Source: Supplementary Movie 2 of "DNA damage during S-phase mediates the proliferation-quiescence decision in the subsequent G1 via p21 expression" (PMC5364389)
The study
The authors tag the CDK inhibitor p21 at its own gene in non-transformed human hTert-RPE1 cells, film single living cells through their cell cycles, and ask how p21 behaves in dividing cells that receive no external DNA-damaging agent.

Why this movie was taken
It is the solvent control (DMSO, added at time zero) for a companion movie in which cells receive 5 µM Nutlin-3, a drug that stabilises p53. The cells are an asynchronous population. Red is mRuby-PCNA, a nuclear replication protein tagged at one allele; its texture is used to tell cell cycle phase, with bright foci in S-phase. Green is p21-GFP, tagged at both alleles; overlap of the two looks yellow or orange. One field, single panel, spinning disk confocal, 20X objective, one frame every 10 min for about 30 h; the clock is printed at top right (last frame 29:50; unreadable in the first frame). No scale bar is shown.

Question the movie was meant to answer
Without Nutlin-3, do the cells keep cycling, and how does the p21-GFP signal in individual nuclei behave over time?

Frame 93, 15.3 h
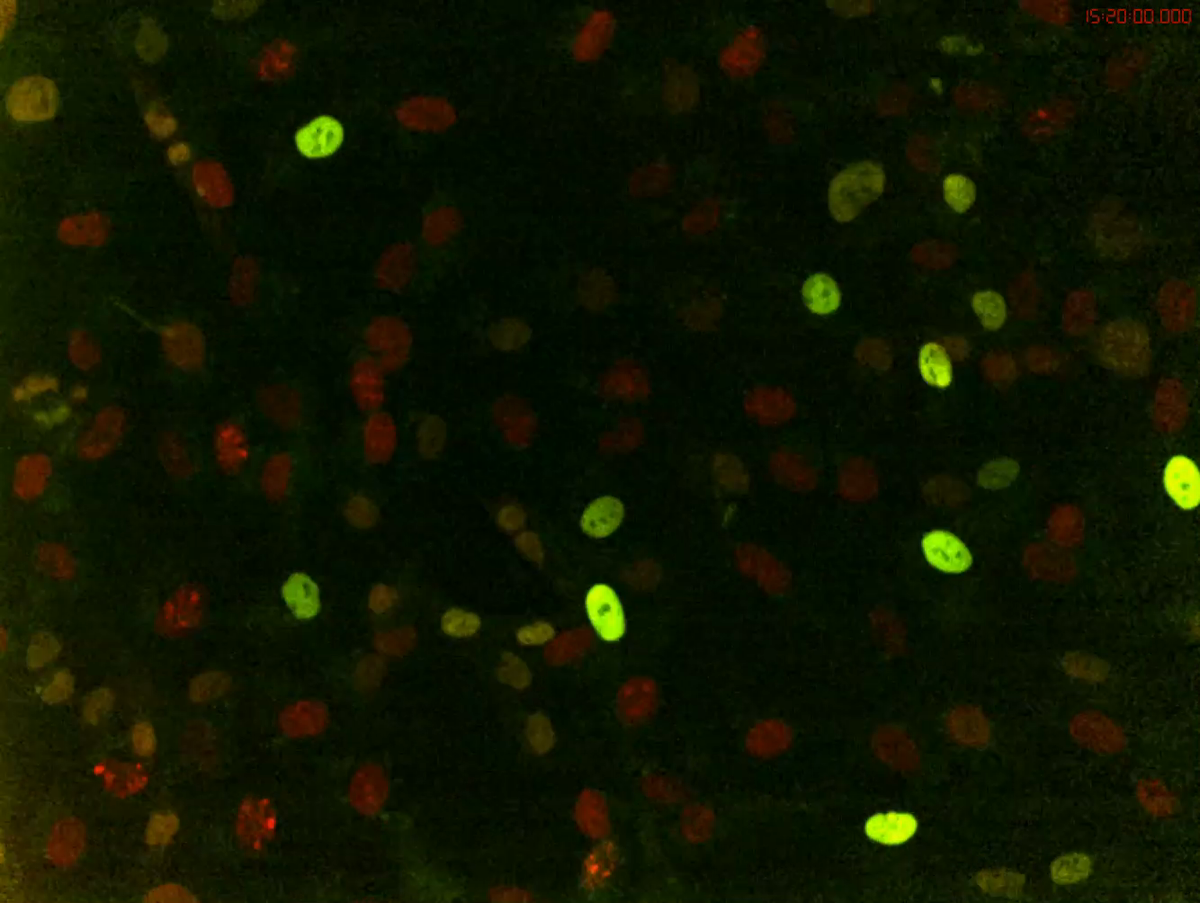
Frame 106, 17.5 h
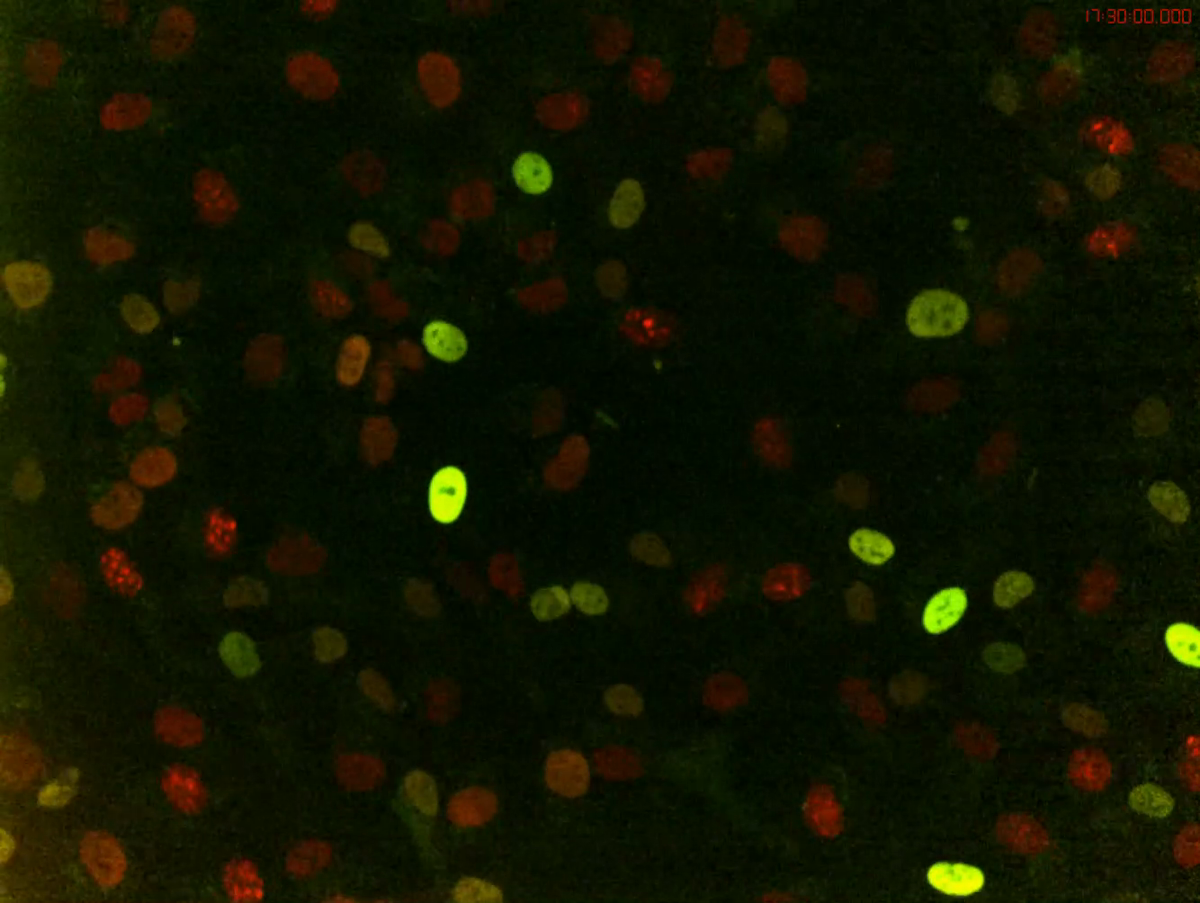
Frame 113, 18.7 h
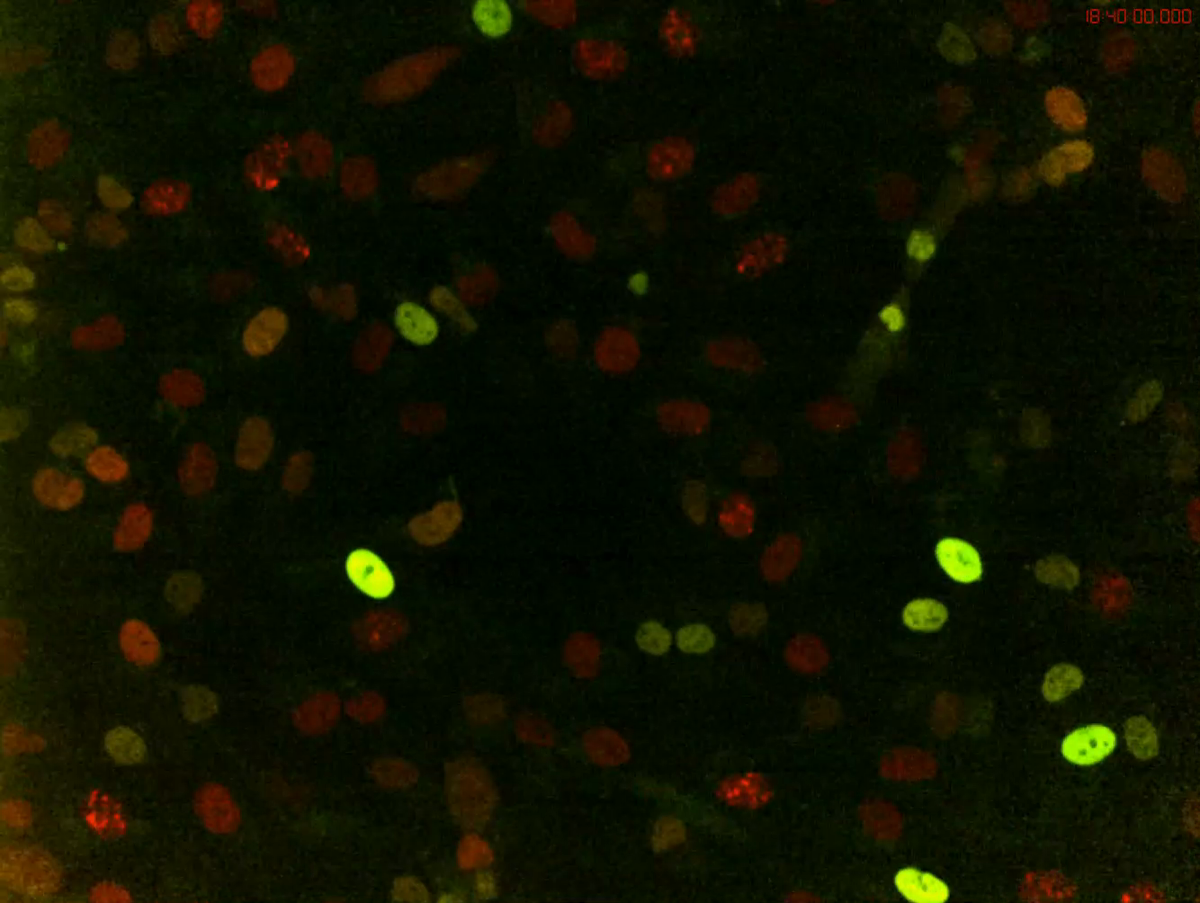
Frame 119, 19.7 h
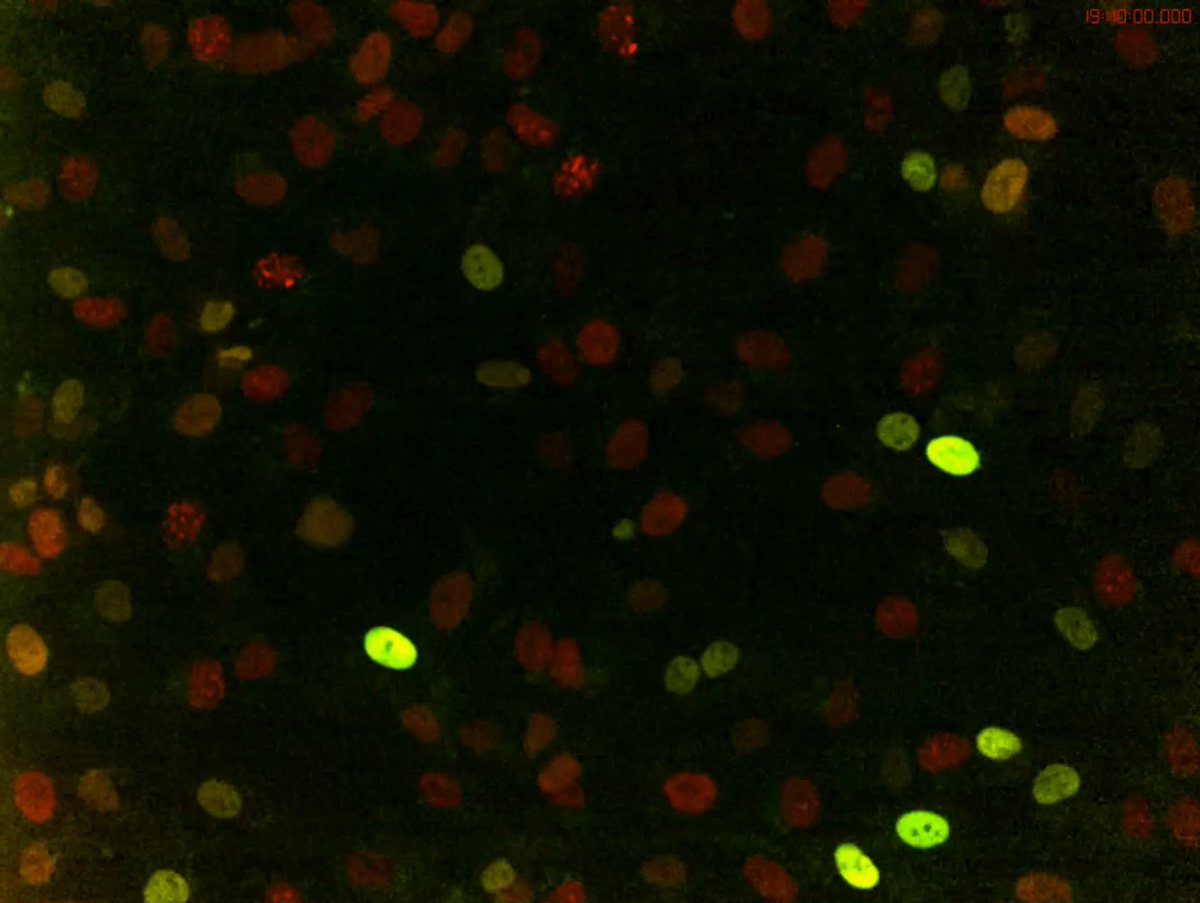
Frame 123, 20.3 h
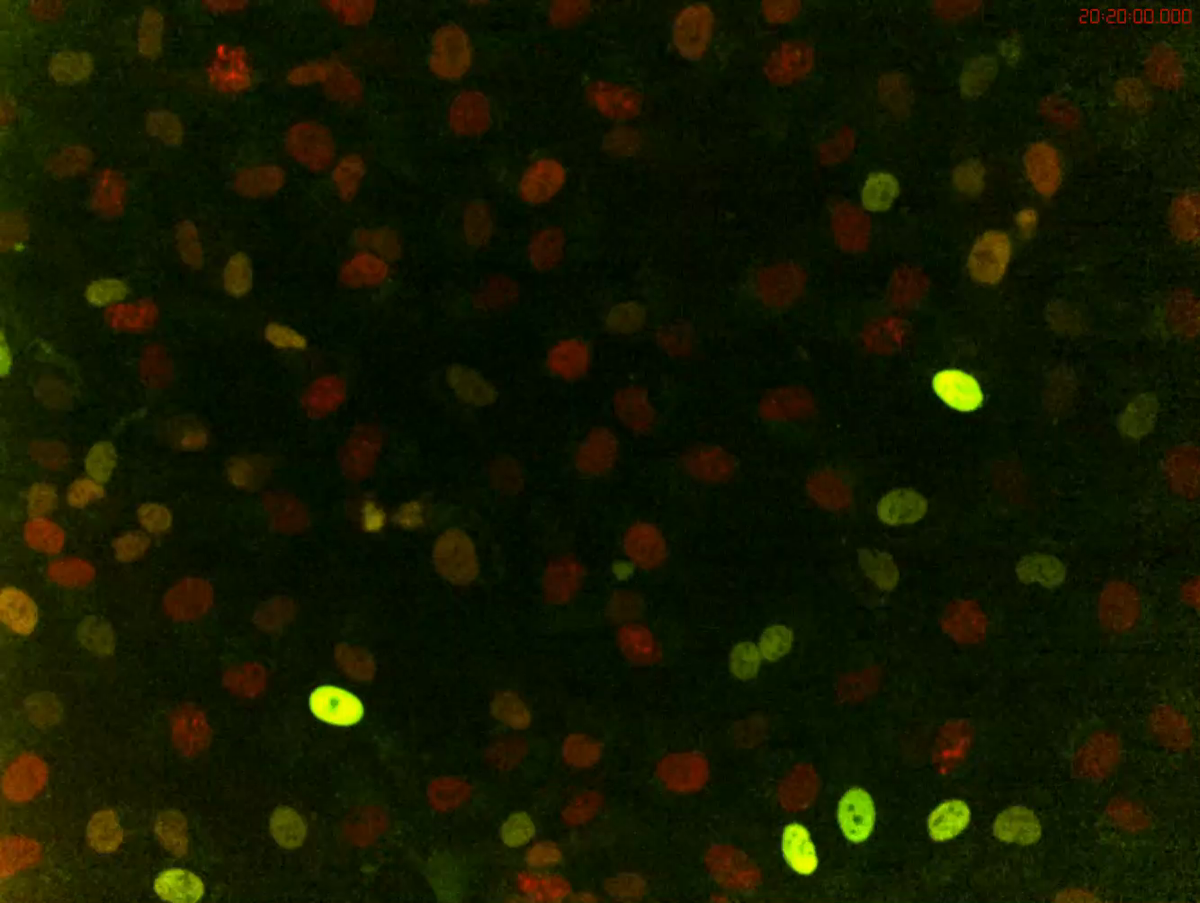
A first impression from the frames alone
Probable sisters of a p21-low mother switch on p21 together after a delay and hold it for many hours. Seen: a p21-low mother divides at about 12.0 h, her probable daughters stay low until about 13.8 h, rise together, then keep p21 without foci to 29.8 h while touching, parting and touching again. Neighbours replicate meanwhile. Inference: the mother passed on a signal, such as replication damage or active p53, and not p21 protein itself. The delay would be the time needed to transcribe and accumulate p21. Staying in contact could also give both the same local input.

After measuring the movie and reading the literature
Sister cells switch on p21 together after division
In one division, a mother with almost no p21 gave two daughters that both began making this cell-cycle brake about 1.7 to 1.9 hours later and kept it for 16 hours without copying their DNA; the source paper already describes this kind of paired arrest.

A dividing cell can pass on a problem without passing on the response to it. The single pair flagged here is compatible with that, and it is the twin arrest the source paper already reports.

What cannot be tested comes first. The film has no damage or p53 marker, so the cause is inferred. The check the first reader asked for, sisters against equally close unrelated pairs, does not clearly favour the sisters: 3 of 14 close pairs, and 6 of 146 overall, match each other as well.

What is seen is firm. The mother shows replication foci until about 9.2 h, spends roughly 2.3 h in G2 and has divided at 12.0 h. One daughter then lies over a neighbour's large nucleus for about 1.5 h and reappears at frame 83. The neighbour goes on to divide into two other daughters at frames 87-88, so the parentage holds.

The mother's p21-GFP sits at baseline through early G2 and edges up in the last hour. Total green in the daughter that can be measured from birth stays flat until about 13.9 h; then both climb to about four times their birth level by 16 h. Inherited protein cannot supply this. Neither forms replication foci before the film ends, and corrected PCNA falls steadily.

'Hold' needs correction. The level dips at 19.7 h, rises 2.3-fold to a second peak at 22.7 h and partly declines, in both sisters (r=0.84, zero lag). Nuclear area and neighbouring red do not explain it.

An upstream signal from the mother remains the best account, mainly because the paper's counts support it: twin arrest in 10 of 64 divisions against under 4.4% expected by chance, sister p21 correlation 0.81, and 53BP1 foci in both sisters in 34 of 142. Contact explains the onset poorly, since the nuclei were then apart, but could contribute later.

It is not a rule. Across 13 scored divisions sisters resemble each other at about two hours (p=0.002) but not significantly at three to four (p=0.29). Movie 4 shows one sister rising alone.

What is left beyond the paper is a paired time course from one division. The paper's own arrested single cells also go up and down over hours (Figs 1b, 2g). Many paired traces, touching and separated, would be needed.

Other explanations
1) Shared local input from contact or surroundings: 20%. For: the sisters touch in most frames, and 3 of 14 close pairs also correlate at 0.84 or more. Against for the onset: at 13.8 h the nuclei were about 70 px apart, other touching cells did not switch on, and levels stayed matched at frames 90-98. Not excluded for the later wave. 
2) Chance coincidence of two independent arrests: 8%. The paper expected under 4.4% twin arrest by chance and saw 16%, 10/64; the time-course match alone cannot reject chance, since 6 of 146 pairs match as well. 
3) Inherited p21 protein alone: under 5%, because integrated green rises several-fold after birth. 
4) Wrong parentage: about 5%. 
5) Focus, illumination or display artefact for the waves (not for the onset): about 10%. Against: red in nearby p21-low nuclei varied only 33-47 and did not follow, and area was constant. For: fast residuals of the sisters correlate 0.59, so part of the small jitter is shared imaging. The red display carries about 0.62 of the green in p21-high nuclei, so the PCNA correction depends on that fit.

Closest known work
PMC5364389 (source, opened): same cells, twin arrest and explanation. Left over: a paired time course of two arrested sisters, n=1, which I did not find plotted. 
PMC10673849 (passages opened): time-series reanalysis of published p53 and p21 single-cell data, including p53 pulsing in untreated cells; my sister/daughter search returned no sister comparison. 
PMC10359942 (abstract only): p21 accumulated in mother G2/M sets daughter quiescence, under glucose withdrawal. 
PMC7736809 (abstract only): review, mother-cycle mitogen and damage signals control daughter S-phase entry. 
PMC4692282 (abstract only): sister-cell correlations in a synthetic oscillator. 
PMC1681500, recalled as relevant to p53 oscillations in sister cells, could not be opened: a lead, not a test.

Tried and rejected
Automatic tracks jumped to red neighbours after frame 100; replaced by hand checkpoints plus joint pair assignment, checked in a 96-frame montage. The unfiltered division detector gave mostly split-nucleus false hits; filtered, 20 remained. Sister test on 12 of these plus the focal pair: at 8-12 frames after birth mean |log ratio| 0.20 against 0.40 for shuffled pairs, p=0.002, r=0.73; at 18-24 frames 0.68 against 0.75, p=0.29, r=0.24, or 0.10 without the focal pair. The late result goes against lasting sister similarity as a rule, though some automatic tracks may be wrong by then; field position may inflate the early one. Only 2 candidates in Movie 1, so no statistics. My first version said unrelated p21-high cells do not follow the sisters (-0.81 to +0.37); the wider test found that many pairs do correlate (median 0.31, 95th percentile 0.79), so that claim is withdrawn as evidence of uniqueness.

